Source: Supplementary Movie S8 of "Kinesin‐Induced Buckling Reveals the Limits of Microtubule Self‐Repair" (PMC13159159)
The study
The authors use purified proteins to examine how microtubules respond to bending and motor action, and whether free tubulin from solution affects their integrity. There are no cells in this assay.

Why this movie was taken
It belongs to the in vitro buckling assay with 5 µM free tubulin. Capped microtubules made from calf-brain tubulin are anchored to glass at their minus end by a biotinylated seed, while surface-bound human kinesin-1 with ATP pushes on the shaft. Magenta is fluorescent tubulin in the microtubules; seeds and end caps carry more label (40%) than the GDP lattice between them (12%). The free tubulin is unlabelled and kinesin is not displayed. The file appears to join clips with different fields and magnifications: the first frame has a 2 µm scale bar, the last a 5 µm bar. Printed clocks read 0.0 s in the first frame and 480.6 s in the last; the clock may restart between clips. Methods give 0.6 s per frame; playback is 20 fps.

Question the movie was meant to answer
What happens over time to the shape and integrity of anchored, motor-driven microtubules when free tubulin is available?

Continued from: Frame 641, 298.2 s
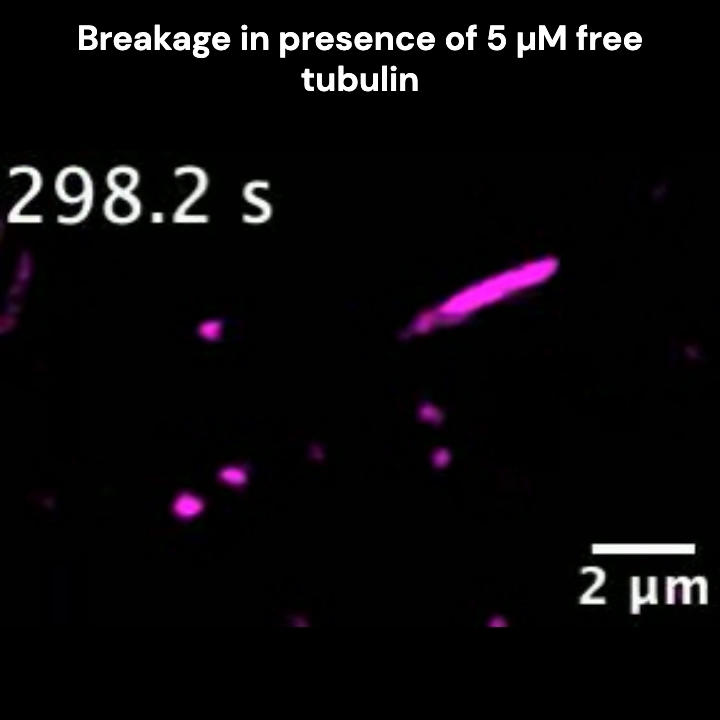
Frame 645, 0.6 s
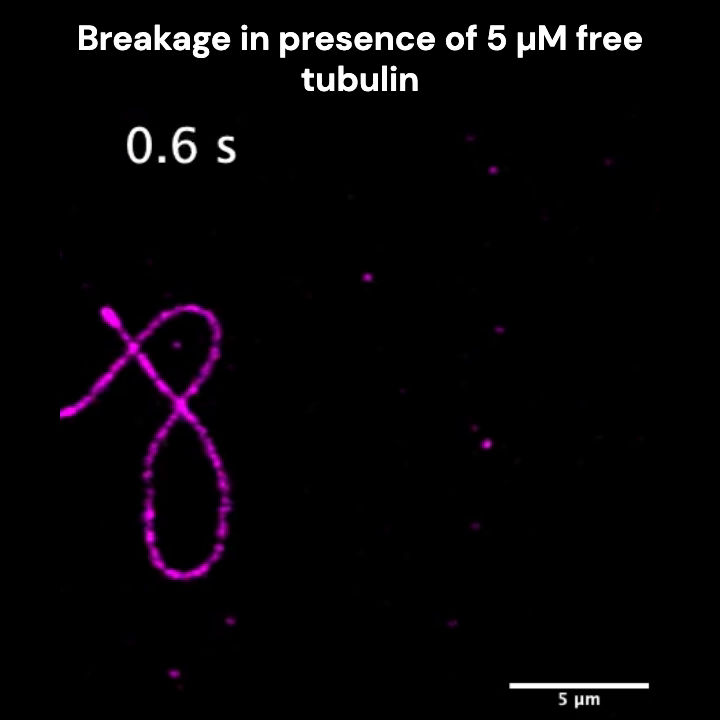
The movie now starts a new recording of a different microtubule: the clock restarts and the scale changes, so nothing here continues from the stub at 298.2 s. The movie's title announces breakage, in line with the snaps inferred in the first shaft.

Kinesin has probably already buckled this shaft by 0.6 s. It makes two successive loops, the larger about 3 by 6 µm, with its tightest bends roughly 1.3–1.5 µm in radius, somewhat gentler than the first microtubule's tightest hairpins. Nearly 30 µm of lattice can be traced without an obvious gap. The speckling fits sparse labelling of the GDP lattice, and the brighter crossings fit overlapping strands.

One end carries a heavily labelled stretch about 1 µm long, either seed or cap; the other runs out of view. Which end stays fixed as the shaft moves should reveal the anchor and polarity.

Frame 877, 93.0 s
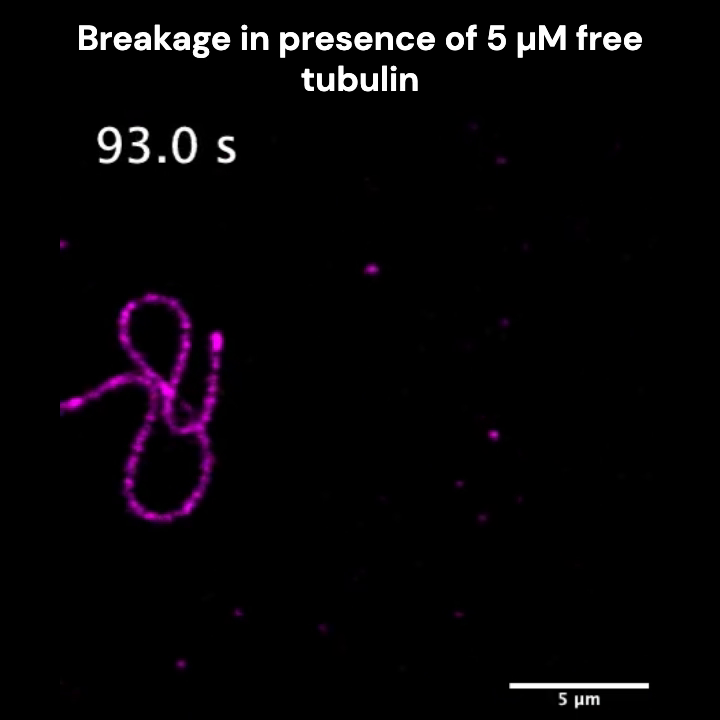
Kinesin recycles this anchored microtubule through successive buckles for over 90 s without visible breakage. The heavily labelled end at the edge of view stays fixed while the opposite end travels, so the former is probably the minus-end seed and the latter the plus-end cap. This corrects the earlier reading that the shaft continued out of view.

The cap follows the shaft's old path around the loops at about 0.4–0.5 µm/s until 77.4 s, averaging slower than the first microtubule. By 93.0 s it has advanced only about 1 µm further; accumulated slack may be resisting the motors, or fewer may be engaged.

At 63.0 s the shaft opens enough to follow from seed to cap without crossing itself. It measures about 29 µm, close to its starting length, so transport explains the cap's retreat, not depolymerization. By 93.0 s it has folded again into two loops and a bend about 0.6 µm in radius. This shows durability under bending, but not whether unlabelled tubulin repaired the lattice.

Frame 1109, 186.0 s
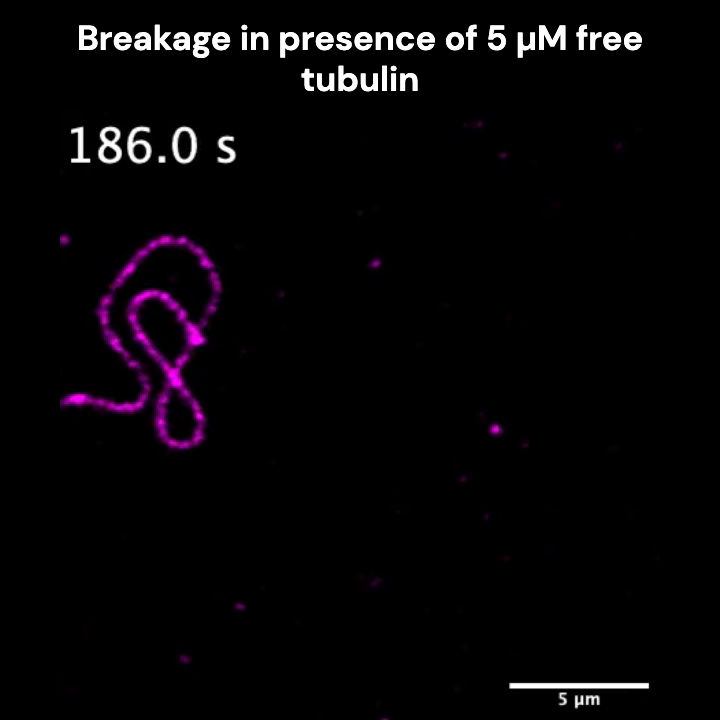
Kinesin keeps folding this microtubule without breaking it, but the plus-end cap has probably snagged on the surface, leaving the shaft held at both ends. The cap seems to back along its old path by 109.2 s, then through a small loop by 123.6 s, at a few tenths of a micrometre per second. The slow advance seen at 93.0 s was therefore temporary. From 123.6 to 186.0 s the bright tip stays within roughly 0.5 µm of one place, which held no fixed spot at 109.2 s, while the lattice swings through successive loops. Motors can still redistribute slack between two pinned ends but cannot draw more in. The nearly straight strand leading to the cap at 155.4 s fits pulling away from it.

At 139.8–155.4 s one loop extends out of view, so two apparent ends there are not breaks. At 123.6, 169.8 and 186.0 s, the likeliest path measures about 27–28 µm, arguing against substantial depolymerization. Whether free tubulin helps preserve the shaft remains invisible.

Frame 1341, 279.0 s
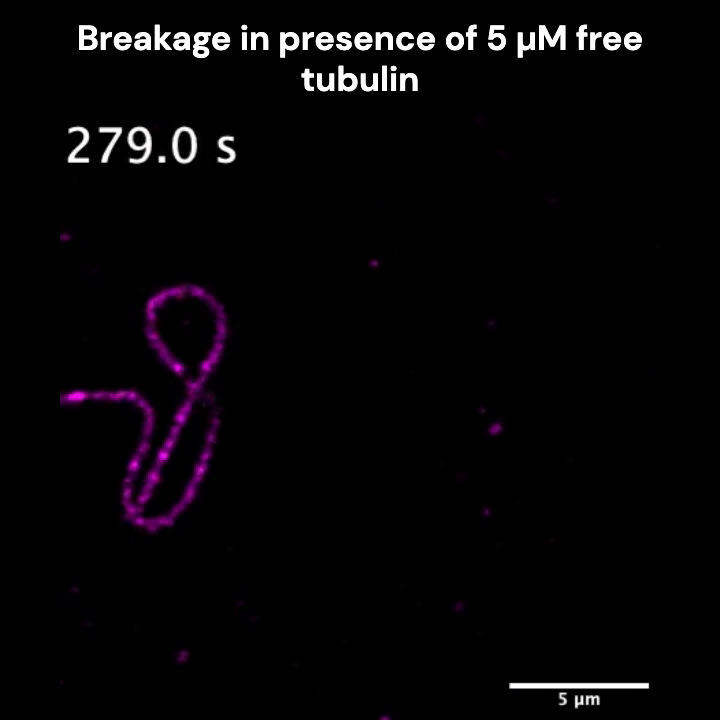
Kinesin still buckles this microtubule without a clear break, and its plus end is now free, so the snag suggested at 186.0 s was only temporary. The snagged tip gives way between about 187 and 200 s, when the crossing that held it shifts by more than 2 µm, and by about 205 s the tail ends freely some 4 µm away. Kinesin then draws the tail along its old path: through a small loop by about 218 s, out of the upper loop by 232.2 s, and back past the crossing by 248.4 s at roughly 0.4 µm/s, matching the cap's earlier transport.

The tip no longer looks distinctly bright, so loss of the cap is possible. Yet when the shaft lies open from seed to tail at about 255 s it measures 28 µm, as it does at 235.8 s. A bare GDP end would be expected to shrink, so this end is probably still stabilized.

The tail can be followed without interruption around the lower hook from 253.2 to 262.8 s, so this part slides along the glass rather than lifting and re-landing. By 279.0 s the shaft has folded again into two loops. Faint gaps appear in different parts of it, fitting lattice lifting out of focus better than one persistent break. Constant length argues against severing and extensive depolymerization, but does not show whether free tubulin repaired the lattice.

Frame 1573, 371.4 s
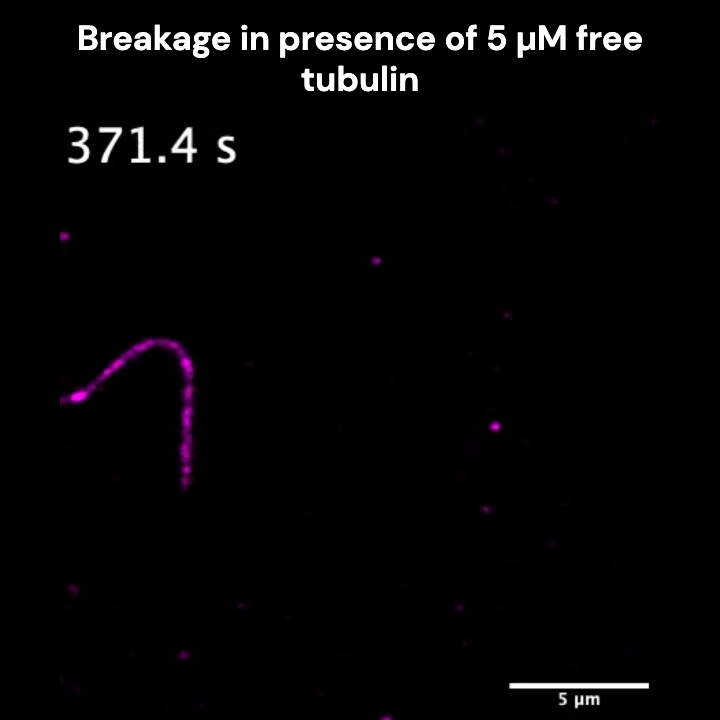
Kinesin-driven bending has now snapped this microtubule mid-shaft, and both pieces survive. At 294.6 s a gap interrupts the bottom of a tight bend, marked by the authors' arrow. The likeliest paths through the crossings give two pieces of about 14 µm, matching the earlier 27–28 µm, so the break is probably recent.

By 325.2 s the severed piece lies along the anchored one, giving a doubled signal for about 8 µm. Freed from the anchor, it then straightens and glides away at roughly 0.3–0.5 µm/s, presumably with its new minus end leading. It measures about 10 µm at 341.4 s and has left the view by 371.4 s. The seed-bound piece keeps buckling, tracing about 11 µm at 341.4 s and 10 µm now.

This suggests gradual loss of labelled lattice, though folding makes early lengths uncertain. Uncapped GDP lattice elsewhere commonly shrinks several-fold faster. Free tubulin may be slowing loss at the broken ends, but its addition would be invisible.

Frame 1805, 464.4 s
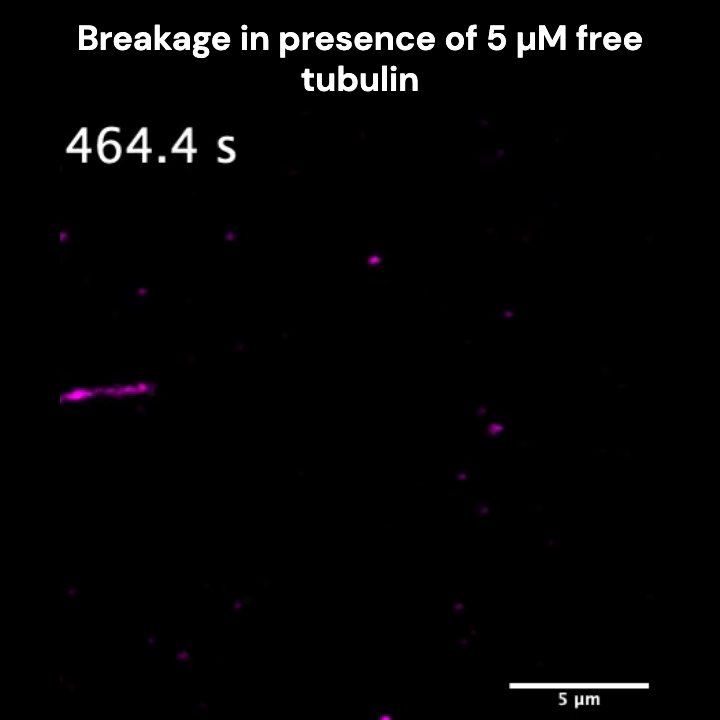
The broken, anchored shaft is now steadily losing lattice, which turns the gradual loss suspected at 371.4 s into clear depolymerization. With no loops or crossings to hide length, the labelled shaft measures about 10 µm, then 8.6, 7.4, 6.5, 5, 4.6 and 3.5 µm by 464.4 s. The seed stays fixed and no slack accumulates, so transport cannot explain this. Loss is from the broken end, which is the shaft's new, uncapped plus end, although small unseen snaps could contribute.

The average rate, roughly 0.07 µm/s, is several-fold slower than GDP lattice typically shrinks. Bound kinesin, reported elsewhere to stabilize GDP lattice, or brief additions of unlabelled free tubulin may slow it; neither is visible here.

Kinesin still bends the shaft sharply through 418.2 s, but the remainder becomes a gentle arc, then nearly straight. A shorter shaft resists buckling more and engages fewer motors. Free tubulin at 5 µM has therefore not prevented net loss after breakage.

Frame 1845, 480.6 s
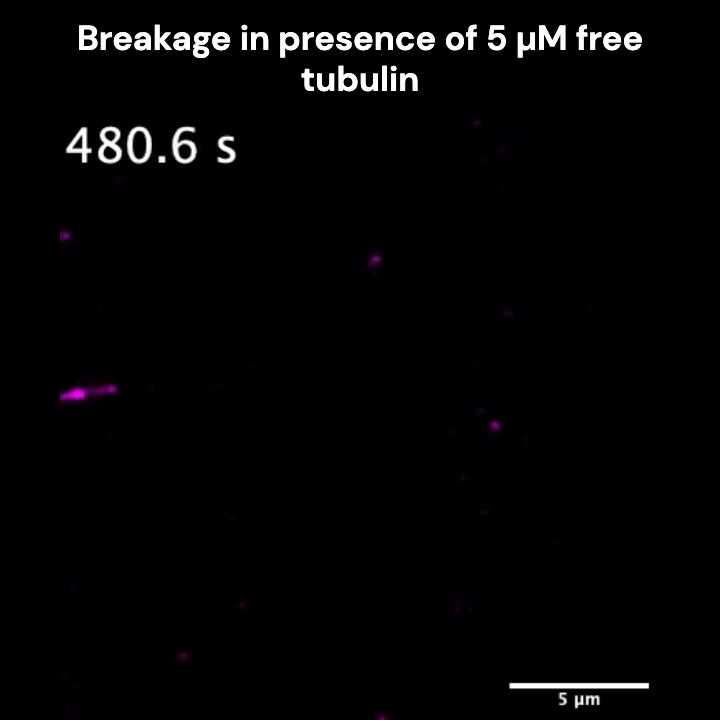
The anchored microtubule keeps depolymerizing from its broken plus end and nears its seed as the recording ends. The labelled shaft shortens from about 3.4 to 2.1 µm, passing 2.9 µm at 472.2 s. This averages about 0.08 µm/s, with perhaps a faster second half. The seed stays fixed and bright while the far end retreats along a nearly straight line, so neither slack uptake nor bleaching explains the loss. Kinesin no longer buckles the remnant, as expected for a short rod with few motors beneath it.

Only about 1 µm of presumed GDP lattice remains beyond the seed. No lasting pause appears. Unlabelled regrowth would be invisible, but tubulin added at the tip must be lost again before labelled lattice can retreat, so any rescue was brief. The stabilized seed would probably halt shrinkage, but the movie stops too early to show this.

Free tubulin at 5 µM thus prevented neither breakage nor subsequent loss here. Whether it delayed breakage by repairing the lattice needs a tubulin-free comparison.

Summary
Surface kinesin-1 walks toward microtubule plus ends, pushing each shaft toward its anchored minus-end seed. The blocked shaft buckles into loops, and its free tail threads along the old path.

In the first recording, a microtubule of roughly 16–18 µm beyond its seed refolds at about 1 µm/s for over 200 s. It seems to vanish near 119 s but is seed-linked again from 121.1 s at unchanged length, so it probably lifted off beside the seed and re-landed. At 214–216 s a piece probably snaps off and glides away, leaving 9–10 µm. Between 249.9 and 257.6 s the rest slides off, probably after a second snap 1–1.5 µm from the seed, and only a stub remains to 298.2 s.

In the second recording, a 27–30 µm microtubule refolds for nearly 280 s with little length change, its tail moving at about 0.4 µm/s apart from a temporary snag. By 294.6 s it has broken mid-shaft at a tight bend, leaving two pieces of about 14 µm. The severed piece glides away by 371.4 s. The anchored piece then shortens from 10 to about 2 µm by 480.6 s, losing lattice from its uncapped broken end.

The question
The movie answers this partly. With 5 µM free tubulin, anchored microtubules withstand minutes of repeated buckling, with bends down to about 0.6 µm in radius, but can still break. The first shaft keeps its length through 196.0 s, then probably loses pieces at 214–216 s and about 250–257 s; crossings and sparse frames make these breaks inferred. In the second, traced lengths stay near 27–29 µm at 63.0, 186.0, 235.8 and 279.0 s; the gap appears at 294.6 s, and steady loss runs from 371.4 to 480.6 s. So free tubulin prevented neither breakage nor net depolymerization afterwards. Whether it delayed breakage or repaired lattice is unanswered: it is unlabelled, no tubulin-free control is shown here, and clips titled "Breakage" were presumably selected for it. In earlier gliding assays, capped GDP microtubules were destroyed by surface kinesin-1 without free tubulin but survived with it (PMC7611741); the strong buckling imposed here may exceed what such repair can offset.

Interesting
1. The broken end shrinks at only 0.07–0.08 µm/s, and the severed piece loses length at a similar rate. In another breakage movie from this paper, whose tubulin condition is not stated on screen, severed pieces shrink at about 0.2–0.3 µm/s. Bound kinesin, reported to expand and stabilize GDP lattice (work reviewed in PMC10022682), may hold it together, or tubulin may briefly add back. I am confident of the slowness, not the cause. Laser-cut microtubules with and without kinesin and tubulin, using differently labelled free tubulin, would separate these.

2. Both shafts break only after more than 200 s of repeated bending, although similarly tight bends came much earlier. Damage may accumulate, as in fatigue, or breakage may be a chance event. For taxol-stabilized microtubules on kinesin, breaking rate rises exponentially with curvature, and a model without memory of past bending was used to fit it; average breaking curvature there matched a radius near 0.6 µm (PMC9719553). Two filaments cannot decide. Comparing break risk with bending history across many filaments would test it.

3. Lattice beside the seed appears to leave the glass and be recaptured (112–121 s), which could relieve compression and delay breakage. The matching lengths before and after, about 18 µm at 106.4 and 130.2 s, make this fairly likely, though another microtubule could have replaced the first. Imaging at two depths, or varying kinesin density or crowding agent, would test it.

